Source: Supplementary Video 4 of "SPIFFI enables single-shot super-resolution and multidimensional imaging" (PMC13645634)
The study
The authors built SPIFFI, a microscope that splits fluorescence into four linear-polarization channels on one camera and computes a processed image from each single exposure. They test it on beads, DNA rulers, and fixed and live cells. The four channels also give the in-plane orientation of the fluorescent dipoles and the degree of linear polarization (DoLP; low means nearly isotropic signal).

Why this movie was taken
It belongs to the live-cell demonstrations. It is an edited presentation opening with a title card. The closing layout appears to be live COS-7 microtubules labelled with a tubulin probe (Abberior LIVE 550). Left: SPIFFI overview, colours probably coding axial depth (ten planes, 300 nm apart, in the paper), scale bar 5 µm. Right: enlarged views, apparently of the boxed region, at Z = 0 µm, coloured by orientation (0–180° wheel) and DoLP (0–1), with a clock in seconds; scale bar 1 µm. Earlier sections are not known; they may include mitochondria labelled with MitoTracker Red (five planes). The frame interval is not stated.

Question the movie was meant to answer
How do the labelled structures change in position and shape over time, and do dipole orientation and DoLP vary along them or over time?

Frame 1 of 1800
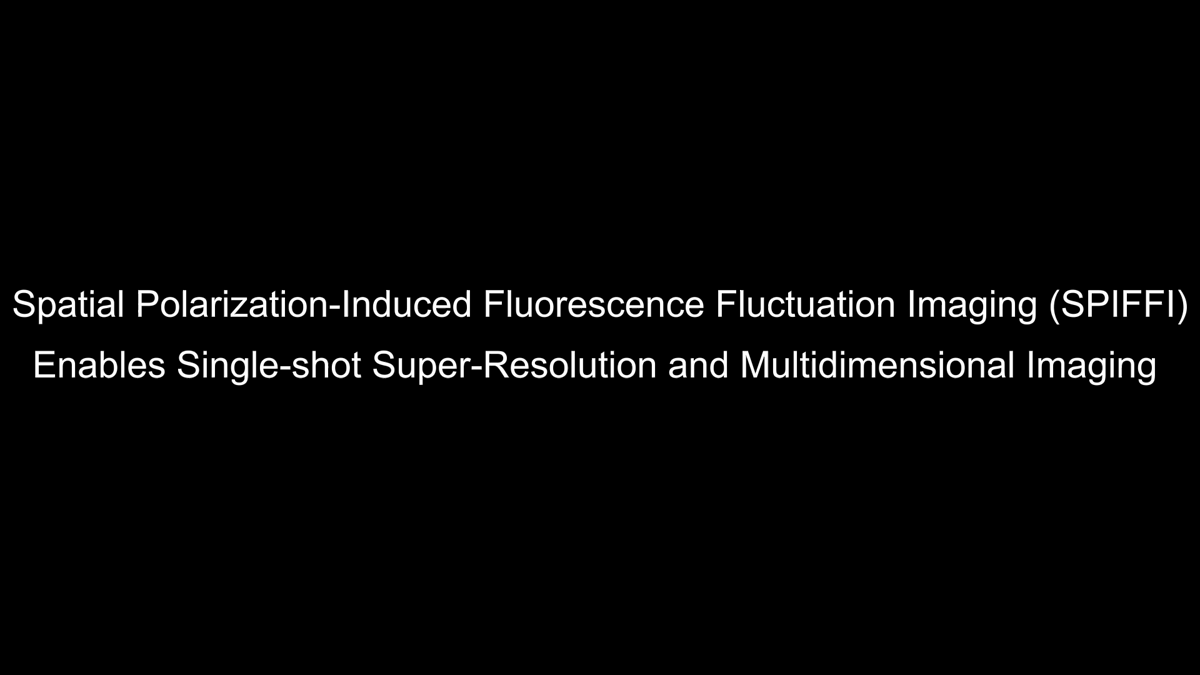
The system is probably the microtubule network of living COS-7 cells, flat fibroblast-like monkey kidney cells whose thin edges spread the cytoskeleton almost into a plane. Each microtubule is a stiff, hollow tube about 25 nm wide, built from αβ-tubulin dimers. In cells like these, plus ends are known to grow while capped with GTP-tubulin and to shrink once the cap is lost. Motors and actomyosin also bend and slide the tubes, which serve as tracks for organelles, mitochondria among them; mitochondria may appear in an earlier section.

The tubulin probe is probably a taxane-type ligand that binds assembled polymer, so it would report filaments rather than free tubulin, and might itself damp their dynamics. If each dye is held rigidly on the ordered lattice, its dipole should turn with the filament's direction and DoLP should be high. Loose dye, or crossing filaments blurred together, would lower DoLP. The experiment therefore asks whether filaments move and reshape, and whether dye order follows them.

No cell is visible yet: the frame holds only the title card, so the network's state, shape and depth are still unknown, and its wording is the authors' claim about the method rather than evidence about the cells.

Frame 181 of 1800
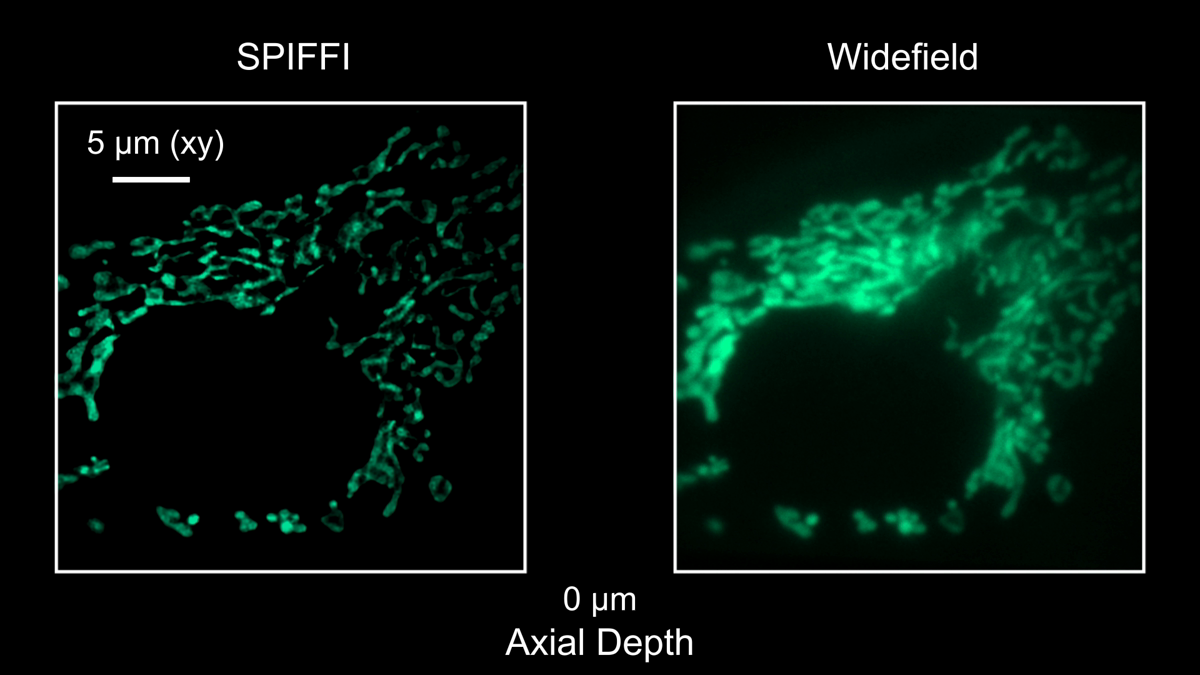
The first cell shown keeps its mitochondria packed around what is almost certainly the nucleus, an unlabelled oval about 17 µm long and 13 µm wide, so this section opens on mitochondria rather than the microtubules I expected first. The label is probably MitoTracker Red, which is known to be drawn in by the inner-membrane potential; that would mean these organelles were energised when loaded.

The mitochondria are mostly short, curved and sometimes branched tubules, with few long threads, a form generally set by the balance of fusion and fission. They crowd one flank of the nucleus and thin outward, while only small clusters lie on the opposite side, probably reflecting microtubule-based positioning and the space available. A ring near the nucleus could be a curled tubule or a swollen organelle with a bright rim.

The brighter perinuclear mass in widefield includes overlapping, out-of-focus mitochondria, so it need not mean higher potential. With one plane at 0 µm, no movement, fusion or fission can yet be judged.

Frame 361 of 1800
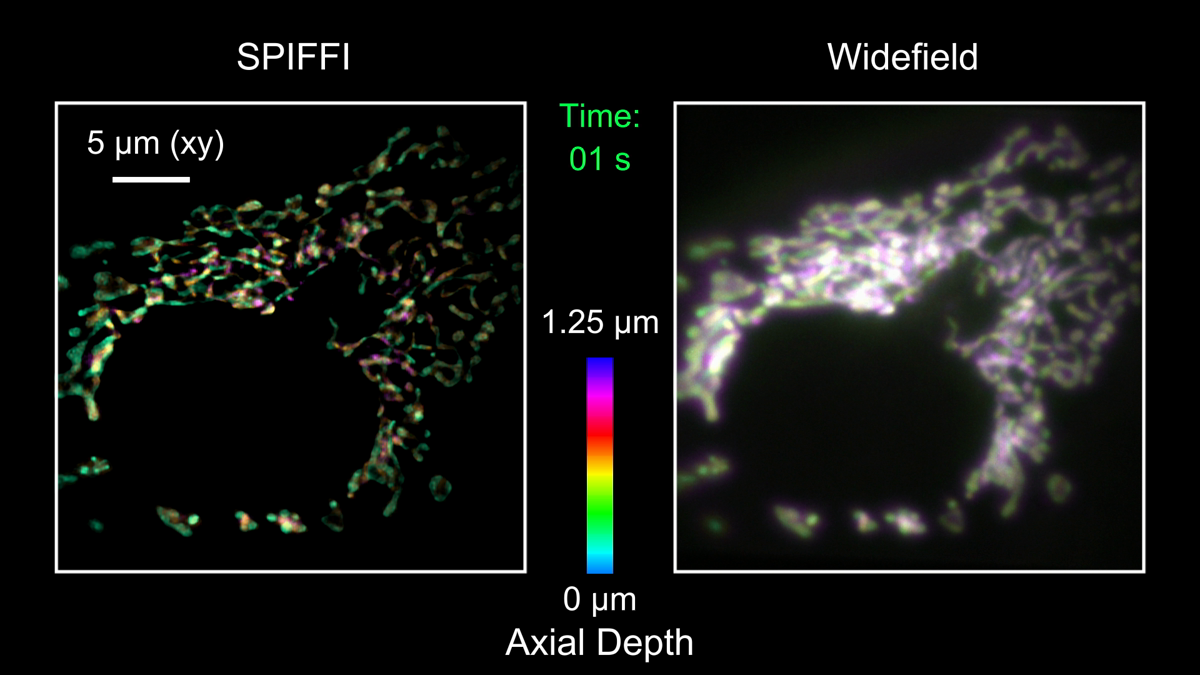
The mitochondria form a layered network around the nucleus, and what changes here is the depth shown, not the cell: planes are added up to 1.25 µm, and the clock has only reached 1 s. In SPIFFI, many outer tubules, especially at the far left flank, belong mainly to the lowest planes. The crowded perinuclear band and the inner tubules on the nucleus's right side add signal from higher planes. This fits a cell that is thin at its edges and thicker near the nucleus. As mitochondria are typically 0.3–0.5 µm wide, this depth could hold two or three stacked layers, supporting overlap as one reason the perinuclear mass looked so bright.

The nuclear area stays empty in every plane, so the nucleus probably spans this whole range and excludes organelles. Widefield's blending of depths reflects out-of-focus light, not mitochondria filling the full height. No movement, fusion or fission is evident yet.

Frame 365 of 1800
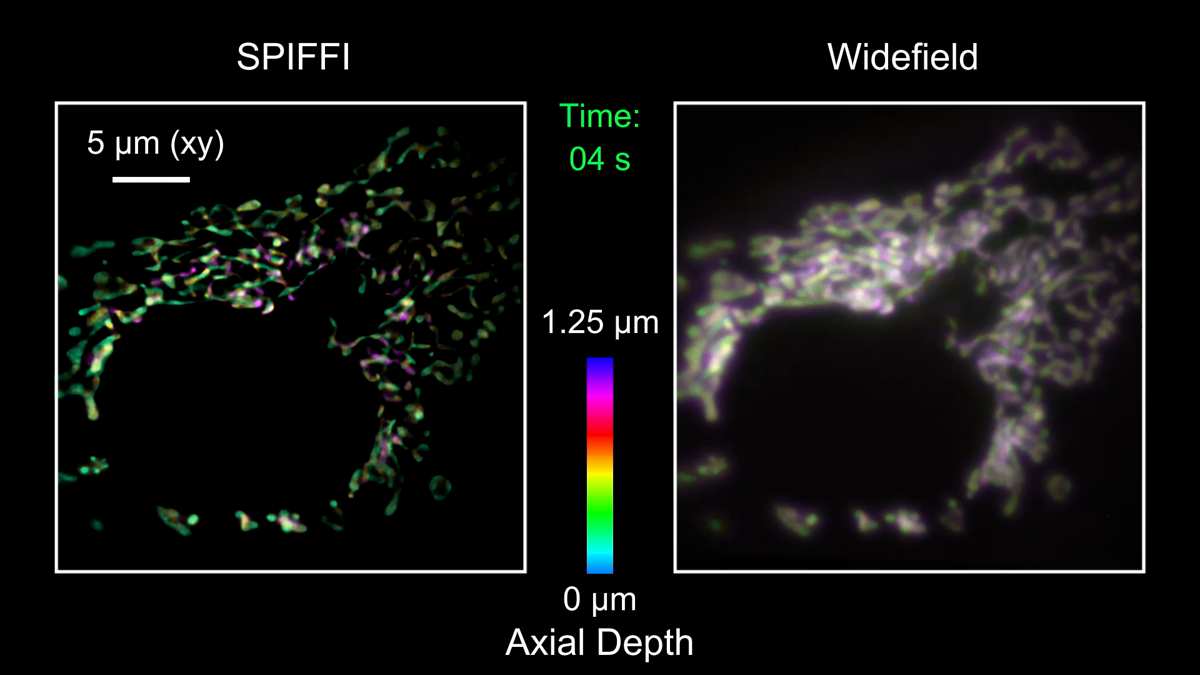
The mitochondria stay essentially parked over these 3 s. The perinuclear band, the clusters across the nucleus and the isolated ring all keep their places and outlines, with no organelle clearly travelling, joining or dividing. Motor-driven mitochondria in other cells often run at a few tenths of a micrometre per second, so a sustained run should have shown. Most are therefore probably docked or held by the cytoskeleton and their crowded neighbours.

The MitoTracker signal falls by about a fifth in widefield, and it does so across the whole network together. Photobleaching could do this, but so abrupt a step, shared by the background, could also come from a change in illumination or display. A transient loss of membrane potential would more often dim single mitochondria or connected stretches, although a cell-wide drop releasing some dye cannot be excluded. Some faint tubules on the nucleus's right flank look thinner or broken in SPIFFI, but widefield shows no matching separation, so dimming and processing explain this better than fission.

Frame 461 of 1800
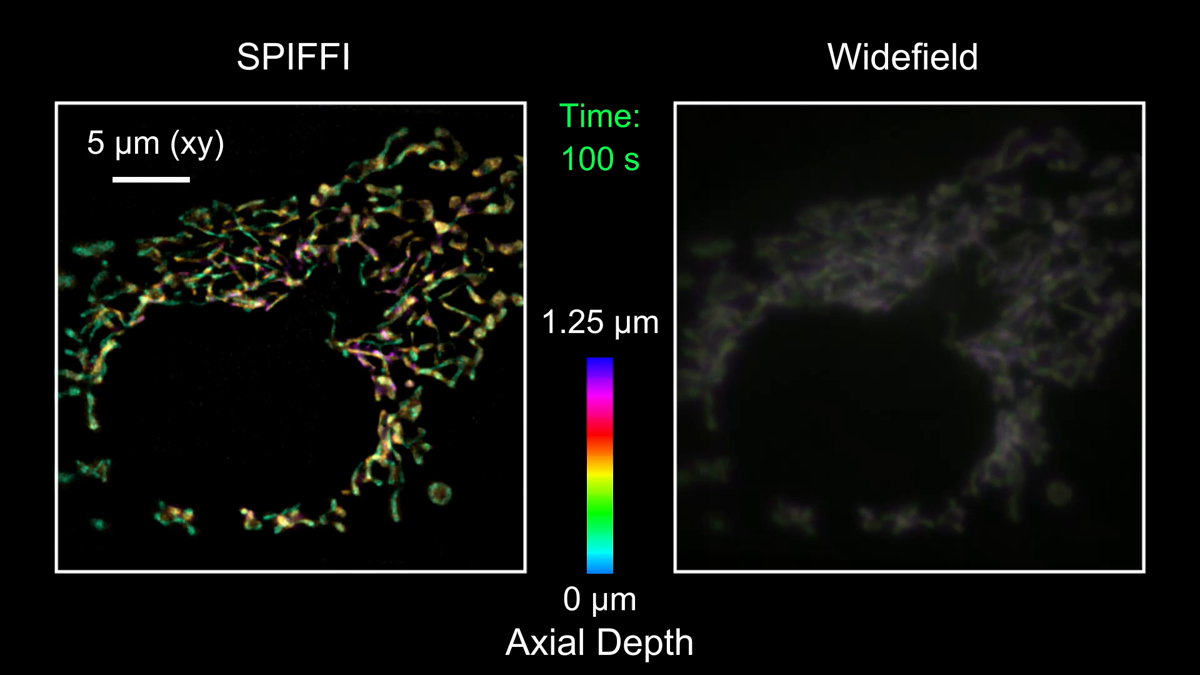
The mitochondria reshape slowly while the network keeps its overall arrangement over these 96 s. Change concentrates on the nucleus's right flank. There a curled mitochondrion about 2 µm wide keeps its central hole until roughly 50 s, rounds into a disc by 70 s and has opened into a mesh of thin, angular tubules by 100 s, while a bent neighbour straightens. Other tubules gather into a wedge pointing toward the nucleus, and the compact clusters below it send out short arms until they nearly form a chain. Widefield shows these changes too. They build over tens of seconds, suggesting slow pulling or sliding along microtubules, or cytoplasmic flow, rather than fast motor runs. The chain could also include fusion, but touching ends look the same.

MitoTracker hardly dims from 4 to 10 s, then fades smoothly to less than 40% of its 4 s level, as photobleaching would; this makes an illumination or display change more likely for the earlier sudden step. Dye release remains possible, but there is no general fragmentation or swelling. SPIFFI stays bright, so it was probably rescaled. The right-flank tubules that looked broken now appear more continuous, weakening the case for fission there. The isolated ring keeps its place while its dark centre fills in, which suits a rounded body with a bright rim; globular mitochondria elsewhere turn out to be indented spheroids rather than rings (PMC5762872).

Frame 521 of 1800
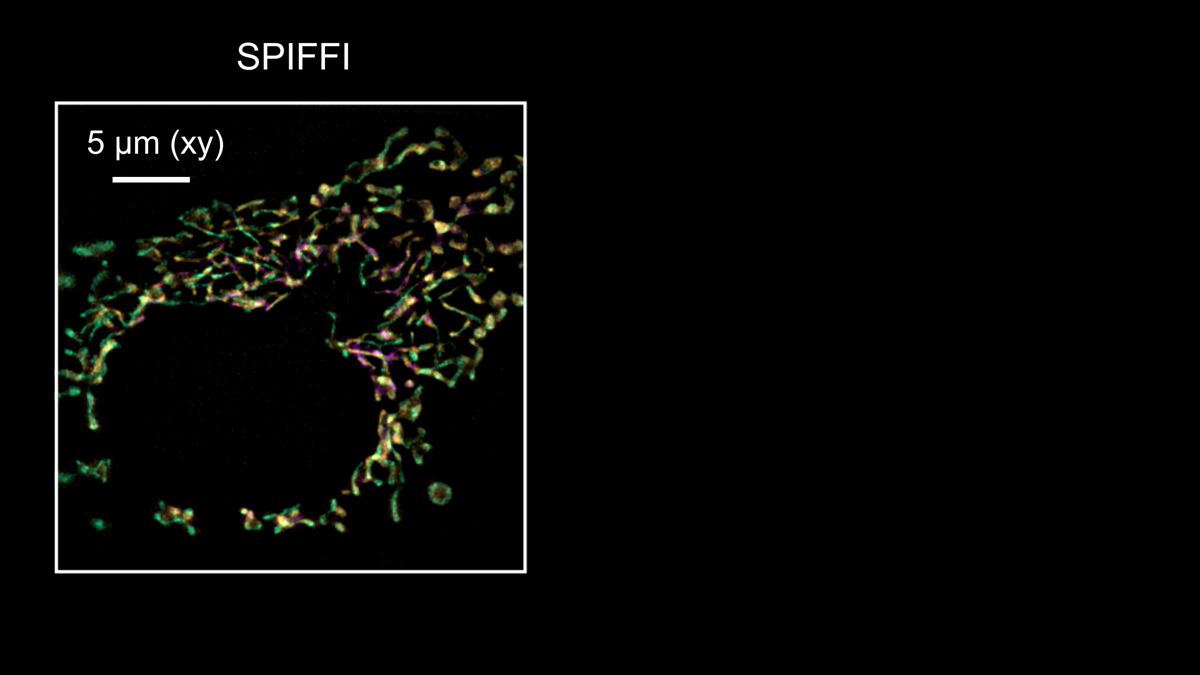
The mitochondria show no new behaviour here because time does not advance. The clock holds at 100 s and then disappears, and the overview remains the 100 s image. The perinuclear band, the wedge on the right flank, the chain below the nucleus and the isolated rounded body therefore keep their places without telling us whether they are stable.

The held image does help with the chain. Narrow dark gaps still separate some of its members, which favours mitochondria lying close together or touching over one continuous fused organelle, although faint links could be lost in processing.

A long, curved tubule at the outer edge of the network is briefly boxed, probably for a closer view. With few neighbours overlapping it, bending, fusion or fission there should be easier to tell apart than in the crowded perinuclear band.

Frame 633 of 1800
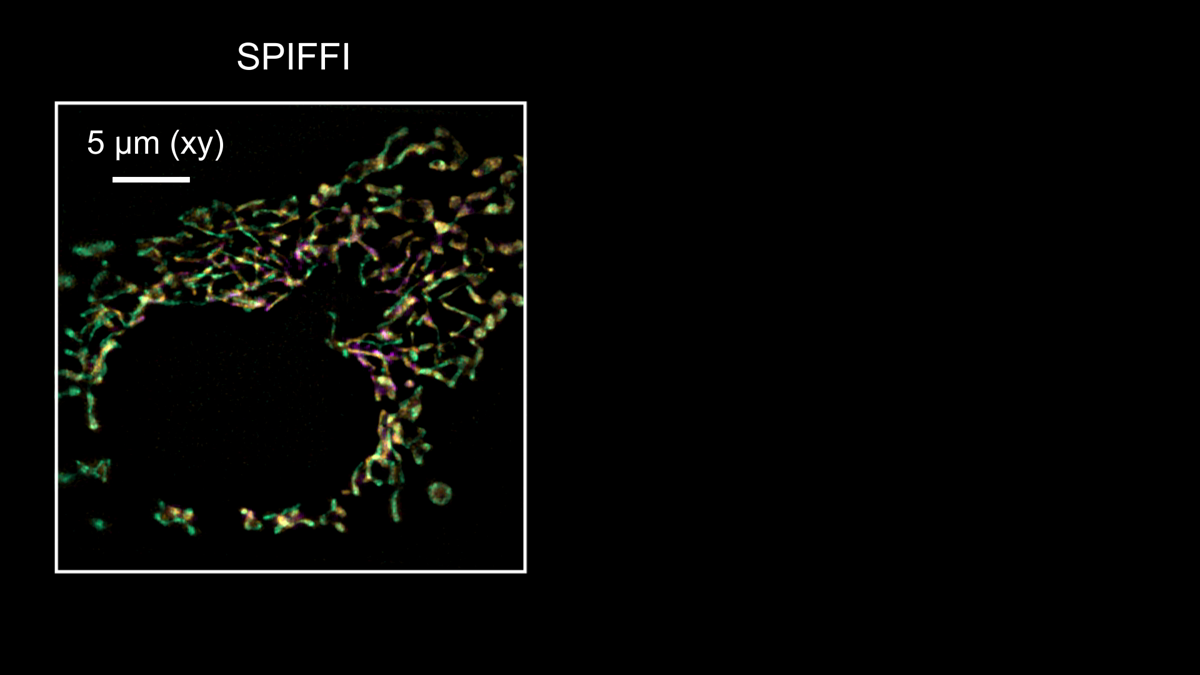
The boxed mitochondrion is caught at a single moment, 50 s, so its shape can be read but not its dynamics. It is a bent tubule with a rounded free end, roughly 0.4–0.5 µm wide along most of its length and narrower toward the far end. A neighbour lies close by but clearly separate, even in widefield.

In SPIFFI, MitoTracker forms bright patches and partial cross-bands a few tenths of a micrometre apart, where widefield shows an almost smooth tube. These could be groups of cristae, the inner-membrane folds that carry the respiratory chain. Individual cristae usually sit closer together, however, and processing a dim, noisy signal can also create patches, so persistence over time would be the test.

The overview beside it is still the 100 s image, 50 s later than the close-up. In it the boxed tubule again ends freely with its neighbour alongside, so there is no sign that the free end has joined anything in between.

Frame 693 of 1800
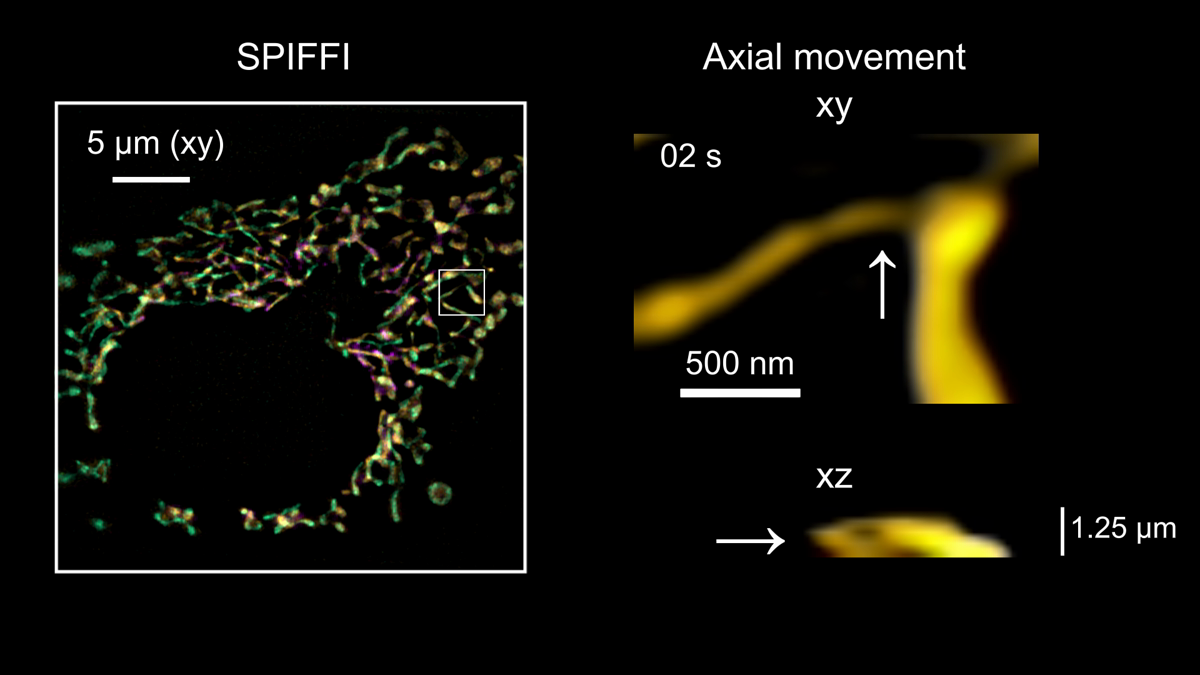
A thin mitochondrial tubule reaches toward a much thicker neighbour on the nucleus's right flank, but its behaviour cannot be judged yet: the rest of the overview is unchanged and this close-up shows only 2 s. By the scale bar, the thin tubule is roughly 0.15–0.2 µm wide and the neighbour about 0.3–0.35 µm, though processing can sharpen apparent widths. Such narrow extensions in other cells can be pulled out by kinesin along microtubules, or be stretches constricted before fission.

MitoTracker fades along the tubule toward the marked gap-like junction. It could be a narrow continuous neck, a free end touching the neighbour, or a segment sloping out of the plane. The side view favours some slope, with the signal arching across depth, but axial blur limits how finely the two can be separated. "Axial movement" is the authors' label; if the marked segment rises or sinks over later seconds, apparent joining or separation in xy need not be fusion or fission.

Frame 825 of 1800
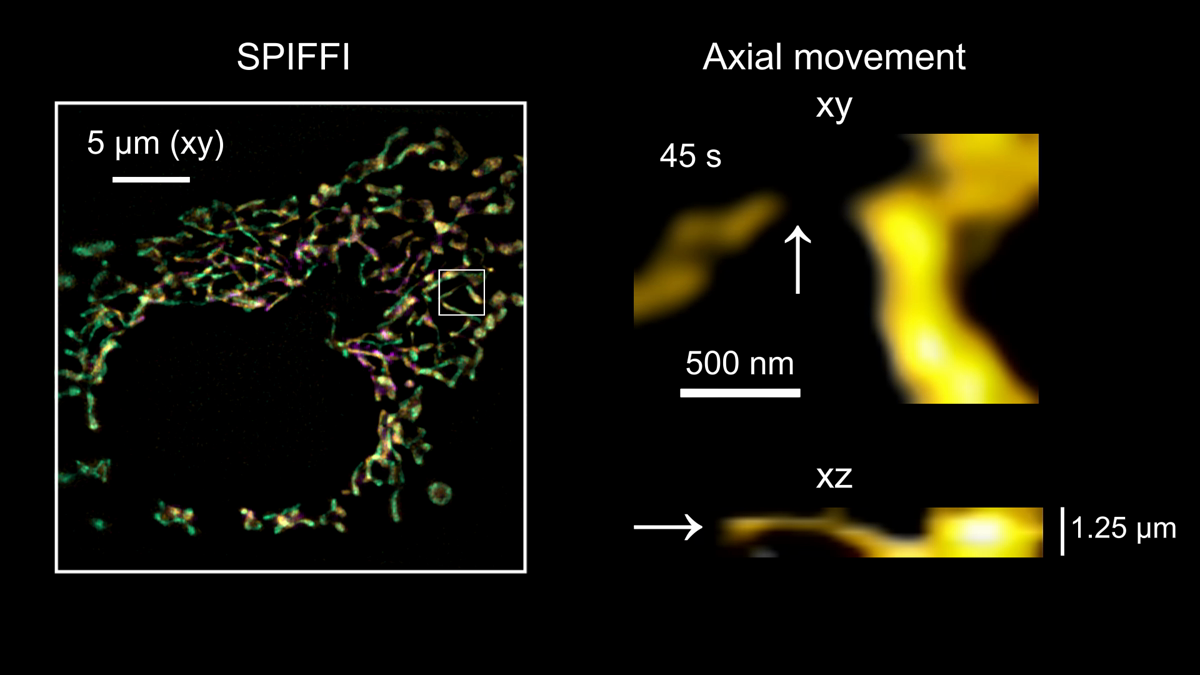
The thin mitochondrial tubule loses its visible link to the thicker neighbour in xy, probably by bending in depth before anything parts. Faint MitoTracker signal bridges the junction through 26 s. At 27 s a gap of about 0.15 µm opens; it reaches about 0.25 µm by 31 s and roughly 0.5–0.6 µm at 37–38 s, then is narrower, near 0.3 µm, at 45 s.

In xz the link sags from about 22 s but stays continuous to 30 s, three seconds after it vanished in xy, as a neck dipping out of that plane would. It then looks broken from 31 to about 35 s. A sloping strand reappears from about 36 s and by 44 s runs down to the neighbour's base. The neck may therefore never have been cut, or it may have parted and met again lower down. Fission, known to be driven by Drp1, or a touching tip letting go remain possible, because a separate mitochondrion beneath could supply the strand.

The neighbour's upper part shifts about 0.25 µm toward the tubule while another mitochondrion comes alongside it. Such slow, partly shared movement suggests cytoskeletal pulling or crowding, rather than fast motor transport.

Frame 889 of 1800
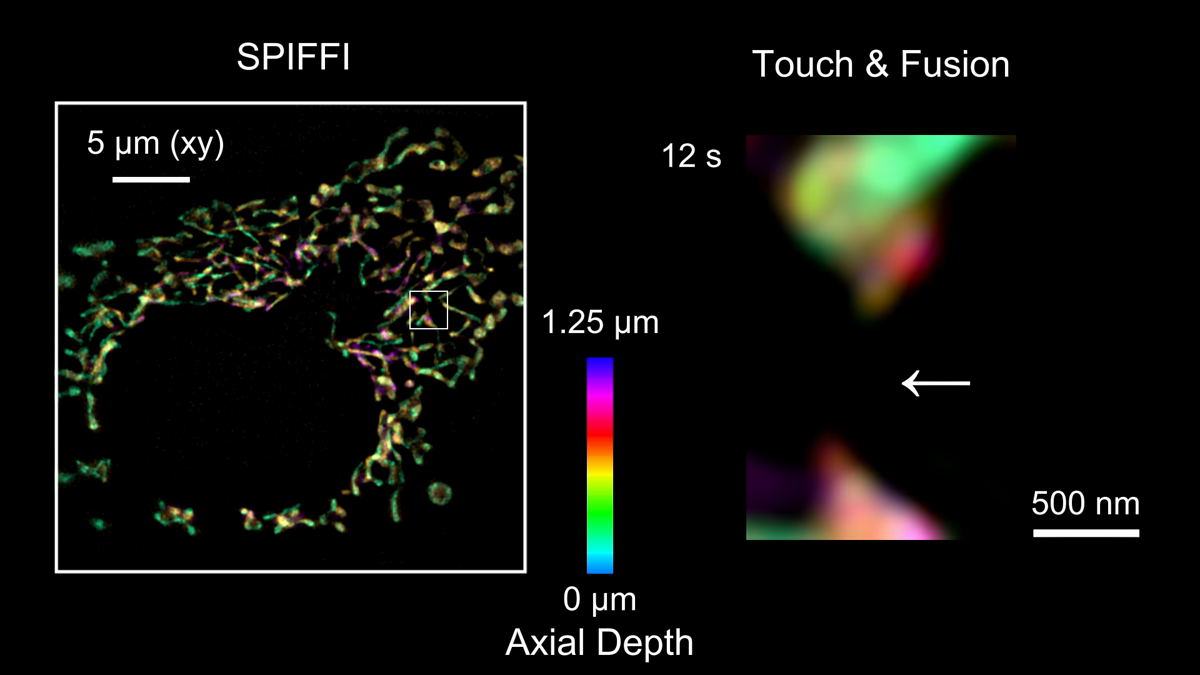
Two mitochondrial ends face each other across a gap of about 0.6 µm on the nucleus's right flank, so at 12 s they are neither touching nor fused. This is a new site at an earlier time than the last 45 s view, so it says nothing more about that junction.

The depth scale places much of the upper mitochondrion near 0.3–0.5 µm, while its tapered end rises to roughly 0.6–0.8 µm. The lower one's narrow tip lies at a similar height, so their ends could meet, although mixed depth signals make these heights approximate. The upper body's breadth could be a folded tubule or two overlapping ones.

"Touch & Fusion" is the authors' label. Fusion is known to need mitofusins to tether and merge outer membranes, then OPA1 to join inner ones. Because MitoTracker marks both partners, it cannot show content mixing. A lasting bridge at one depth, with both sides then moving together, would favour fusion over contact.

